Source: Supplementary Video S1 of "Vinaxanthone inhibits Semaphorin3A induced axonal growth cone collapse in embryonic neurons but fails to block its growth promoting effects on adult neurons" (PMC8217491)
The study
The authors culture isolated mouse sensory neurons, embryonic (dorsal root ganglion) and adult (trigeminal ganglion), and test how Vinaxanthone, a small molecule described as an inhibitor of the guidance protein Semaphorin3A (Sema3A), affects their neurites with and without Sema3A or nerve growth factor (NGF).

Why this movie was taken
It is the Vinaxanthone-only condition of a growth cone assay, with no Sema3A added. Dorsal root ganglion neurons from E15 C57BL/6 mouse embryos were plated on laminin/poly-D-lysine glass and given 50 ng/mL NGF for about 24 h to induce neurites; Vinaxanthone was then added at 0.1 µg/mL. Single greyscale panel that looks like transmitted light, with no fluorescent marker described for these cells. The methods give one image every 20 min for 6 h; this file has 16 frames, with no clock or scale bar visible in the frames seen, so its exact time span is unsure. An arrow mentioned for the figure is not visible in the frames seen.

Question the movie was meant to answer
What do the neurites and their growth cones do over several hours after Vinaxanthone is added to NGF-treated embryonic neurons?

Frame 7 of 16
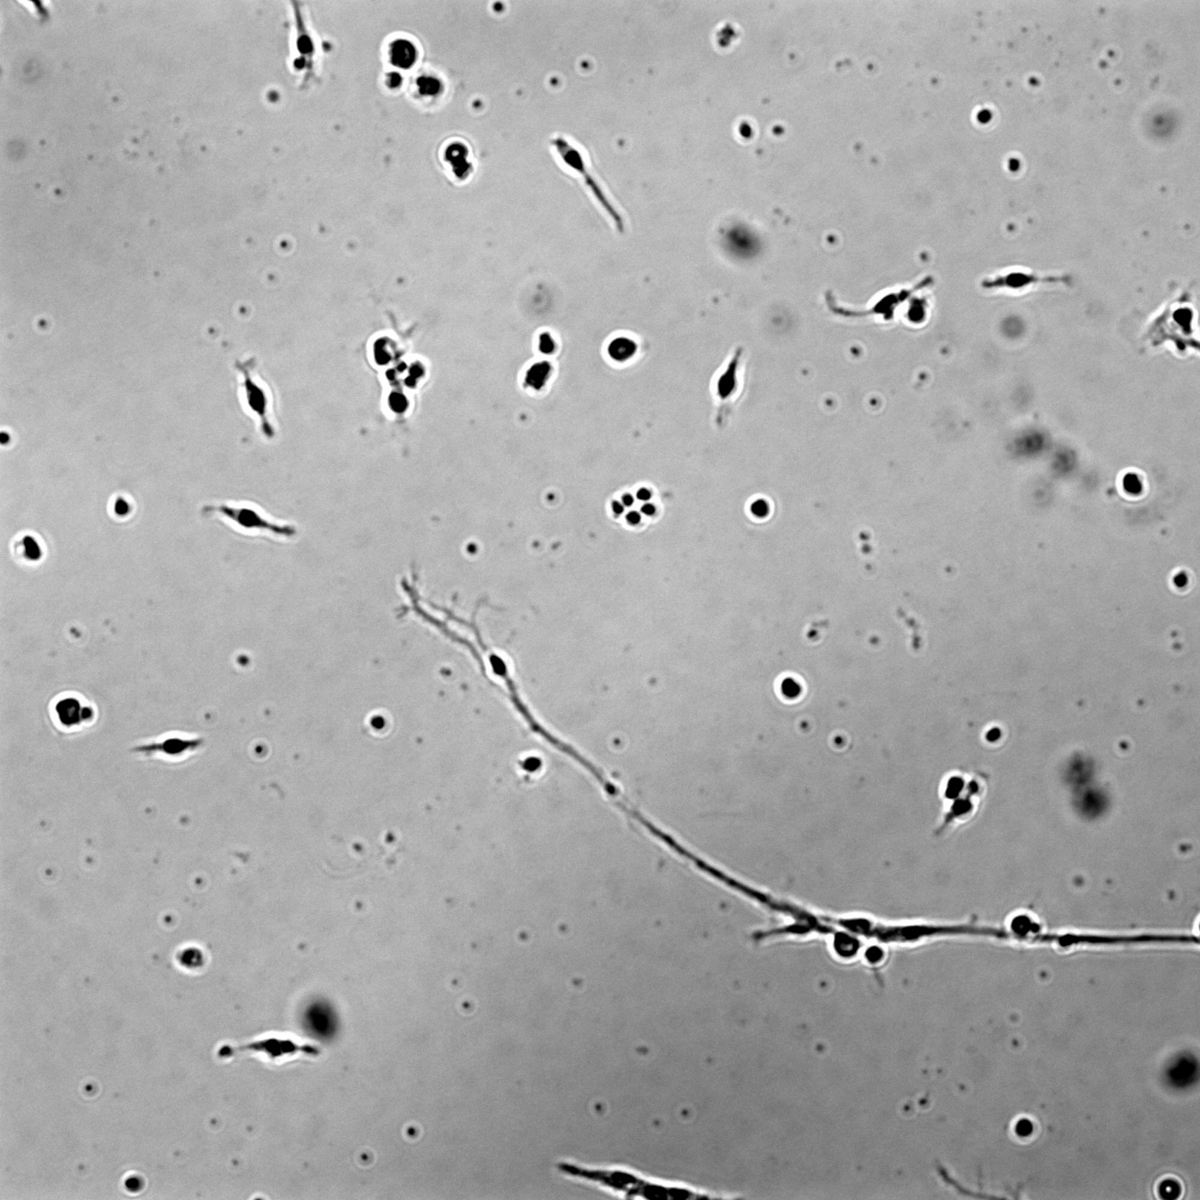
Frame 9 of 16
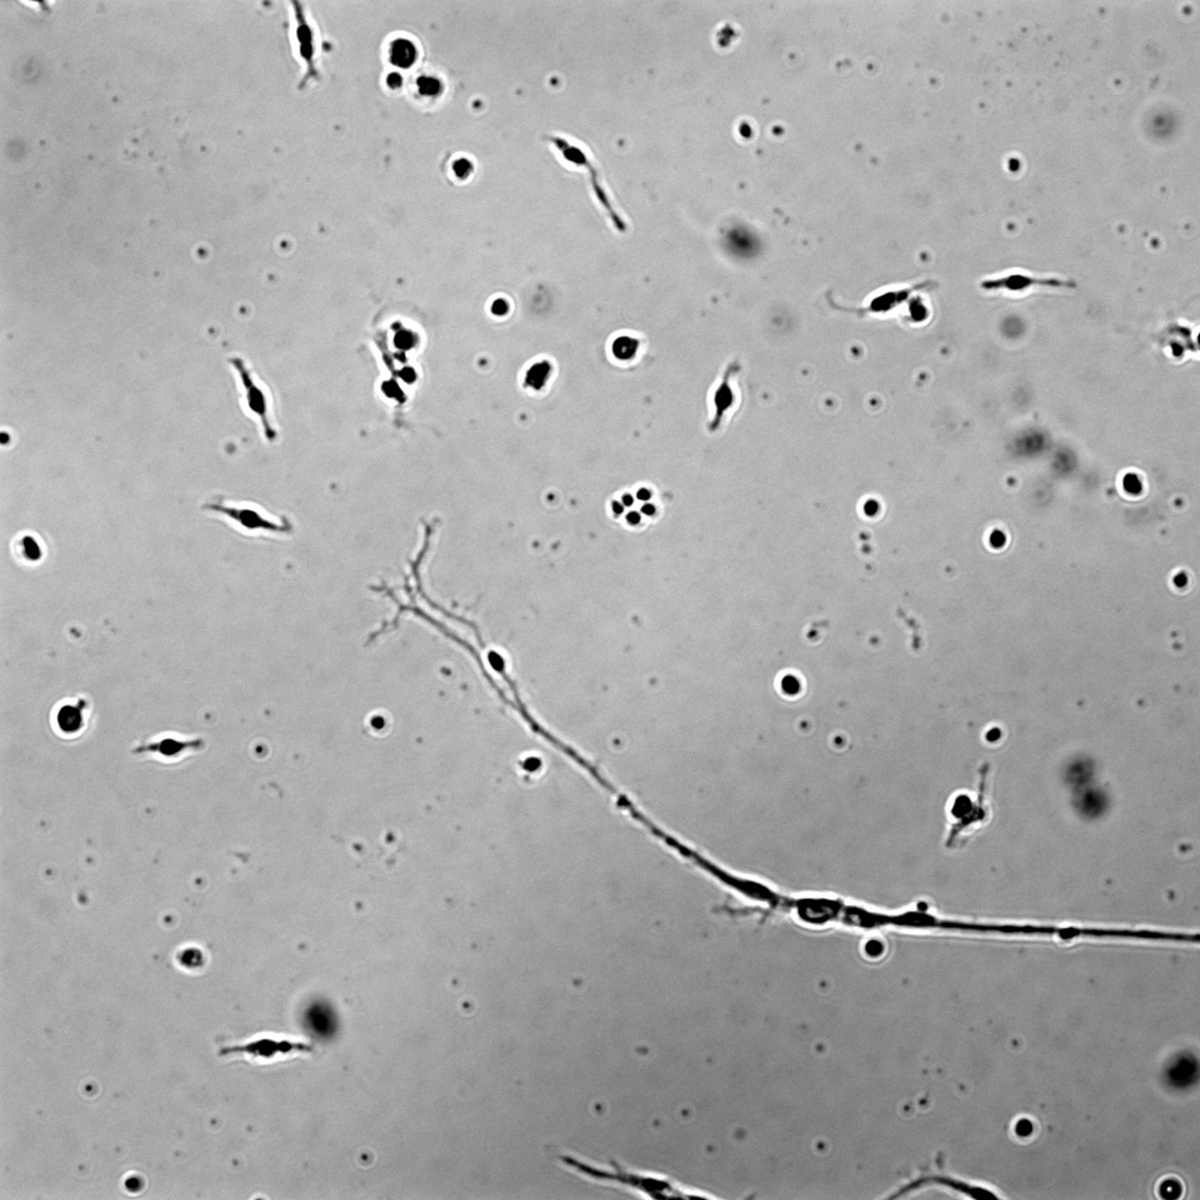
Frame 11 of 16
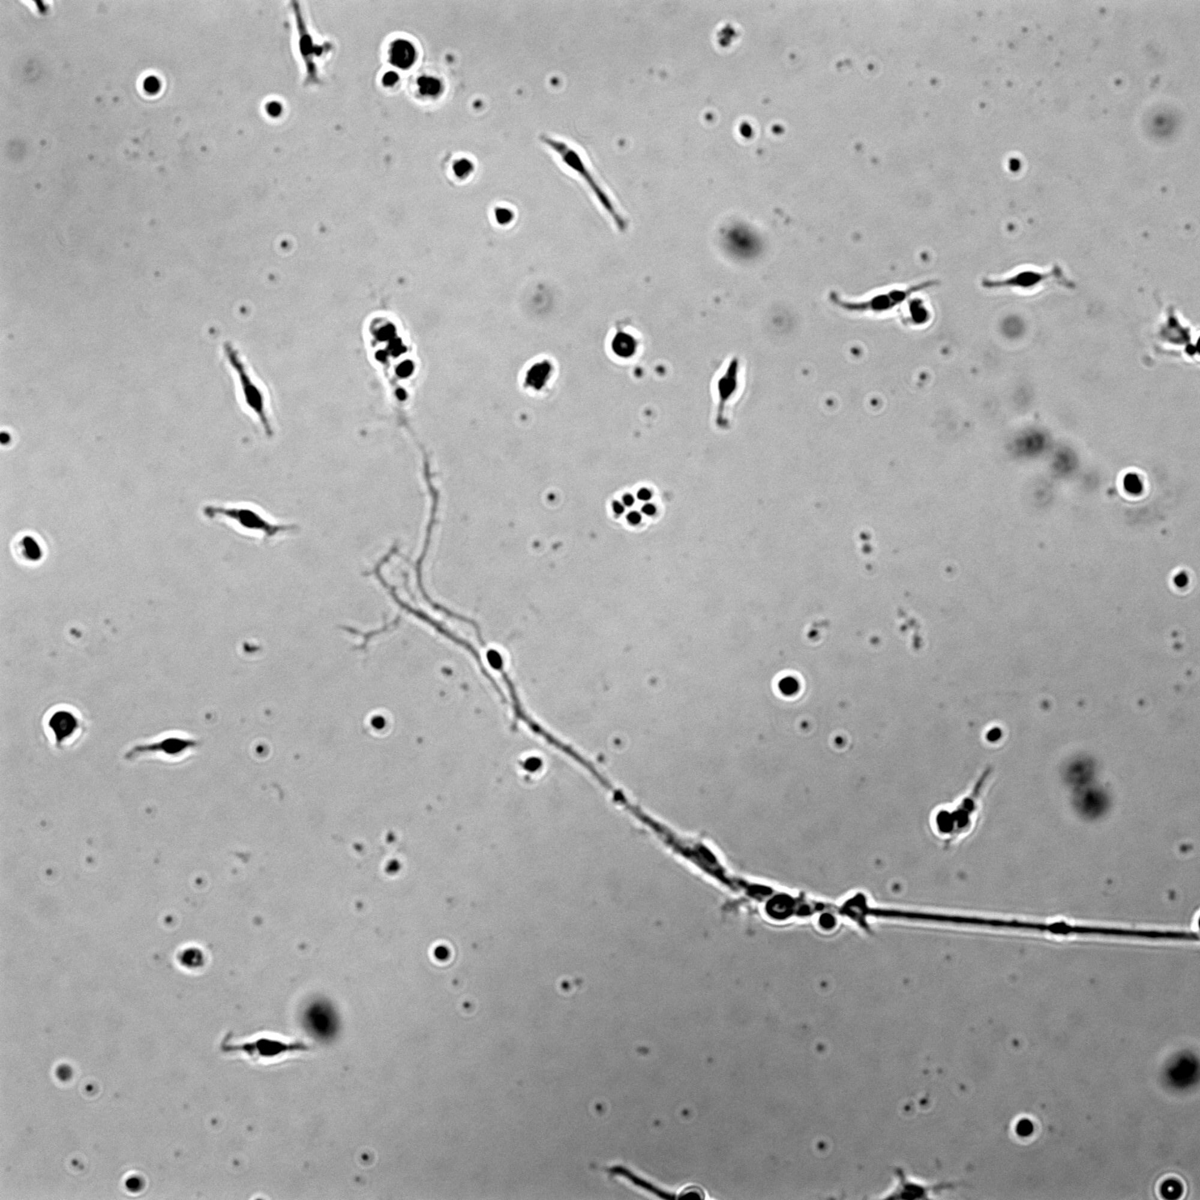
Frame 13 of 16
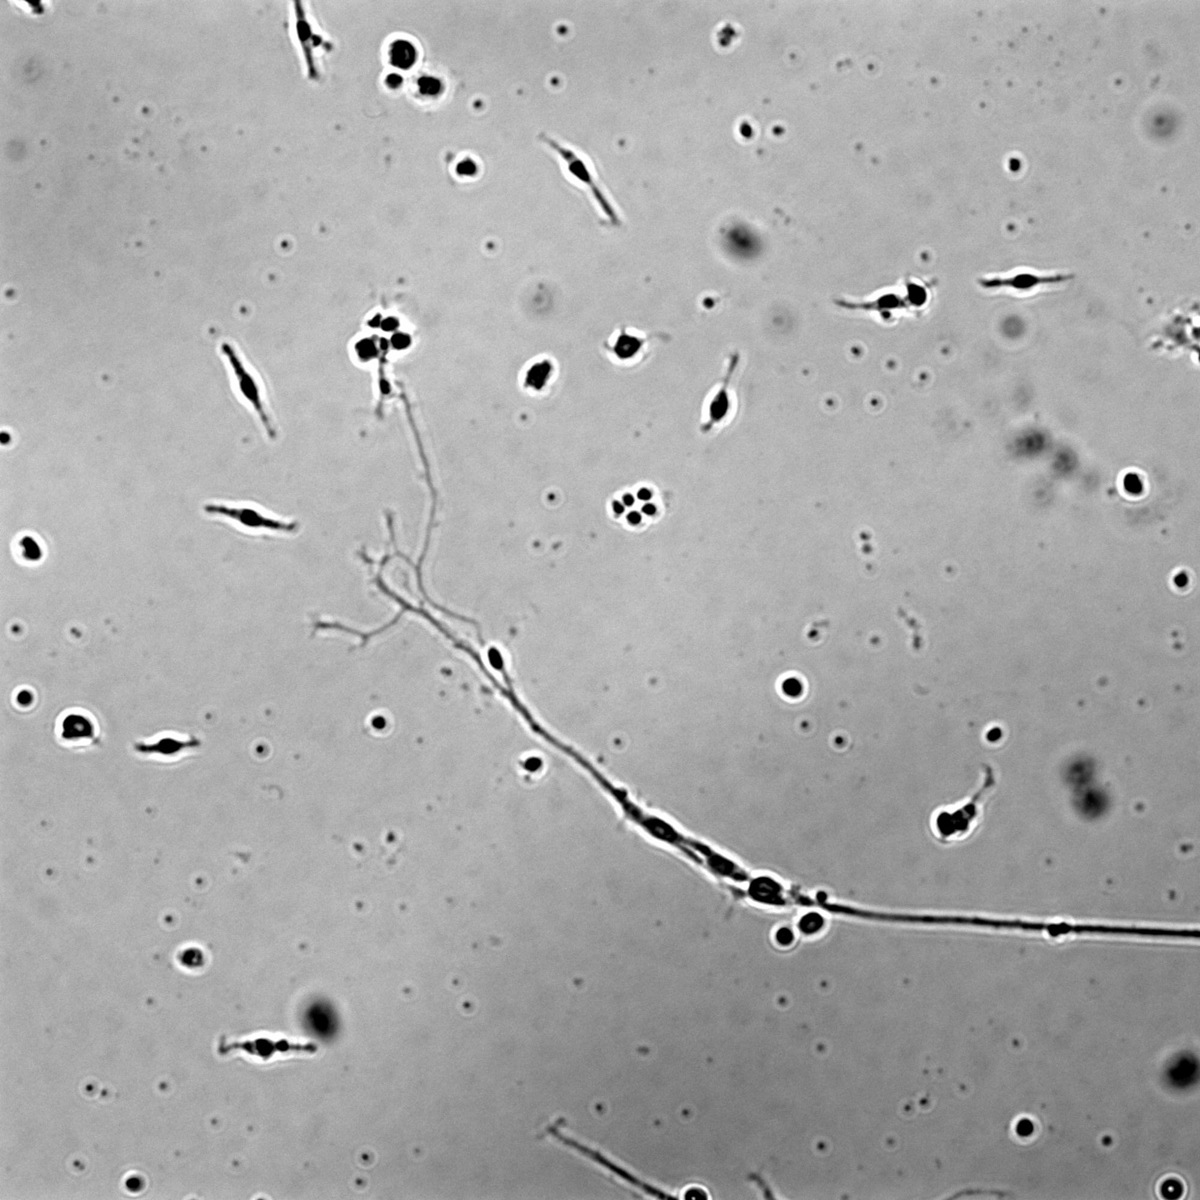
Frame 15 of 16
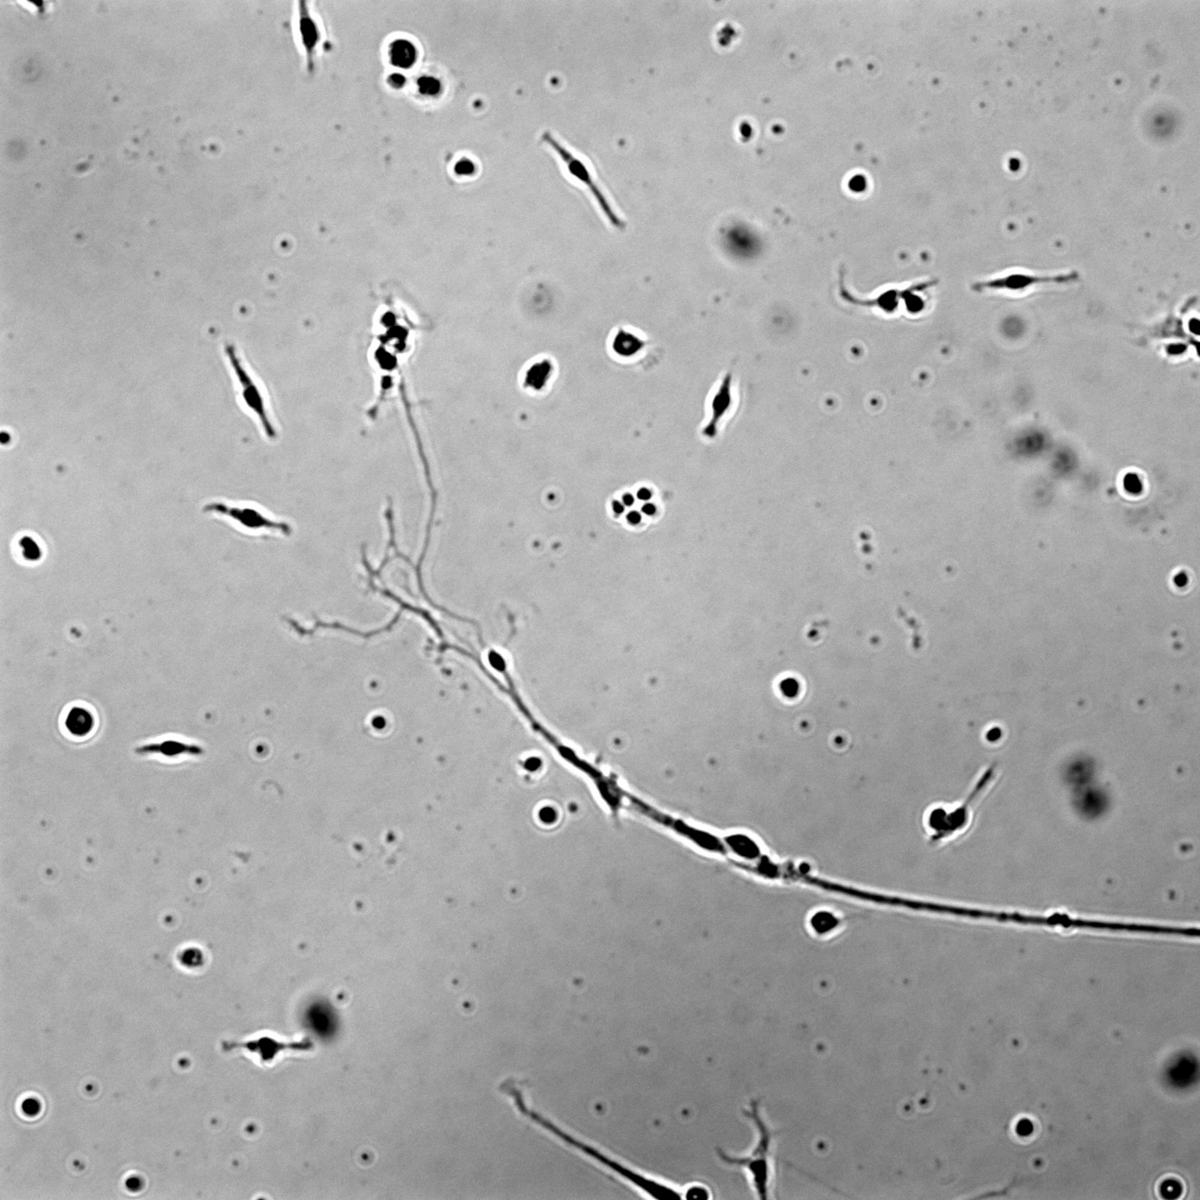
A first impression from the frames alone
The leading axon front bridges to the clump in one disproportionate jump. Seen: the tip gains modestly from frame 8 to 9 and again to 10. Between frames 10 and 11 the gap to the clump closes with a firm shaft plus a faint last stretch, a gain several times the previous step. Extension then slows as the shaft firms up. Fine processes already project from the clump toward the axon in frames 9 and 10. Inference: the axon may have met a clump process and grown or been pulled along it, so one saltatory step would be a contact-guided bridge between two protruding partners. Known: axons extend faster along cell surfaces or neurites in many cultures. A spontaneous growth burst within a 20 min gap is the main alternative.

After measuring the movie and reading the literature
Nerve fibre and cell cluster bridge a gap
In one event, a growing mouse sensory nerve branch closed the gap to a nearby cell cluster between two frames, but its solid shaft sped up only about 1.7- to 1.9-fold, and the fine last stretch may belong to either partner.

What cannot be tested comes first: without labels or faster frames, neither the owner of the faint stretch nor the cause of the fast step can be settled, and this is one event.

A side branch of a sensory axon nears a cluster of rounded, unlabelled cells, and between frames 10 and 11 the two become joined. The joining is real. The outsized jump depends on what is counted.

The movie is steady there. The firm front gained 30, 26, 50 and 44 px from frame 8 to 12, or 30, 24, 42 and 37 px at a stricter threshold. The shaft sped up less than twofold and the next step was nearly as large, so it did not leap and then slow. Against this, a looser tracing that runs through the faint line gives 100 px, which is the jump the first reader saw. The contact steps are also the largest measured in this arbor: 0 of 12 free-branch steps exceed 33 px.

The faint stretch is not noise: each fifth is darker than its flanks by 9-25 grey levels, against 5.8 for the 99th percentile of background. Before contact the clump already bore fine processes, found in the approach zone in 5 of 10 frames, one almost where the firm shaft ends in frame 11. Contrast is lowest in mid-gap and rises toward both partners. None of 3 earlier tips fades so slowly (2-5 px against 18 px). I infer that two protrusions met. But an axon tip in the Vinaxanthone plus Sema3A movie carries a similar faint extension before it reaches a cell, so the axon could have made the whole line. I put the shared bridge at 0.55.

Pulling is unlikely: the clump drifts away from the axon before and after contact, and the shaft's bend stays fixed. Whether contact caused the speed is open.

In that other movie, 2 of 2 joinings close within one interval, but 0 of 2 show a disproportionate step by eye. The Sema3A movie shows retraction and offers no test. No untreated movie exists, so the drug's role is untested.

The paper shows the finished bridge in Fig 1A without comment and scores collapse only; Fig 5 and the supplement add nothing on contact. The nearest known result is zebrafish Schwann cells extending bridging processes that axons cross, speeding on contact (PMC4457030). What is left is one more instance, in mouse embryonic culture. Two membrane labels and frames every few seconds would settle it.

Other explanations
1. Spontaneous fast growth; the faint end is the axon's own leading filopodium. ~0.3. For: the high step lasts two intervals; an S3 tip shows a long faint extension. Against: 0 of 12 free-branch steps are as large, and the mid-line contrast minimum. Not excluded.
2. Contact-triggered acceleration, a possible component of either account. ~0.3 (overlaps the best explanation). For: 50 and 44 px exceed all 12 free steps measured. Against: 0 of 2 S3 joinings show it; one event; free steps come from other branches.
3. Axon pulled across by the clump. ~0.05. The clump's dark-cell centre drifts away from the axon: y 381 to 358 in frames 6-10 and 358 to 337 in frames 10-16. It was already moving before contact, and the shaft kink near (434,495) stays put. Slow retraction of a held clump process is not formally excluded.
4. Uneven frame interval. ~0.05-0.1. The frame difference is ordinary, but there is no clock, and 16 frames at 20 min make 5 h, not 6 h.
5. Drug effect: not testable without an untreated movie.

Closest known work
NEAREST: PMC4457030 (opened in passages), zebrafish sensory axon regrowth. Schwann cells extend bridging processes into a gap, axons cross as soon as it is bridged, stalled axons resume on contact, and the discussion says regrowth accelerates on growth-cone contact. Same: processes from both partners, contact, faster extension. Differs: labelled in vivo regeneration, versus one unlabelled mouse embryonic culture event with clump cells of unknown type. Left as new: only this setting, n = 1.
PMC7076157 (review, opened in passages): cites Mason 1988, astrocytes and granule neurons both make microspikes, and contact stabilises the neuronal ones into a neurite. Same two-sided protrusion, other cells. It also notes limited evidence for Schwann guidance in development.
PMC5741660 (opened in passages): hippocampal neurites alternate stops, ~0.5 and 2-3 um/min; supports the spontaneous rival.
PMC9203819 (abstract only): reciprocal cytoneme contacts in Drosophila; looser parallel.

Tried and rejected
- Drift or splice: rejected.
- Faint line as noise: rejected. A 5-px average along the least-cost route fell to 2.8 in mid-gap, but the straight integrated profile shows the line is present and thinnest there.
- Threshold 30 for the front: discarded because the shaft dims.
- 'Several times the previous step' for the firm front: rejected at thresholds 8, 12 and 20. It returns (100 px) when the faint line is included with looser tolerance.
- Pulling: clump centre measured, moves away from the axon.
- Long faint tip as unique to contact: weakened by the S3 frame-9 tip.

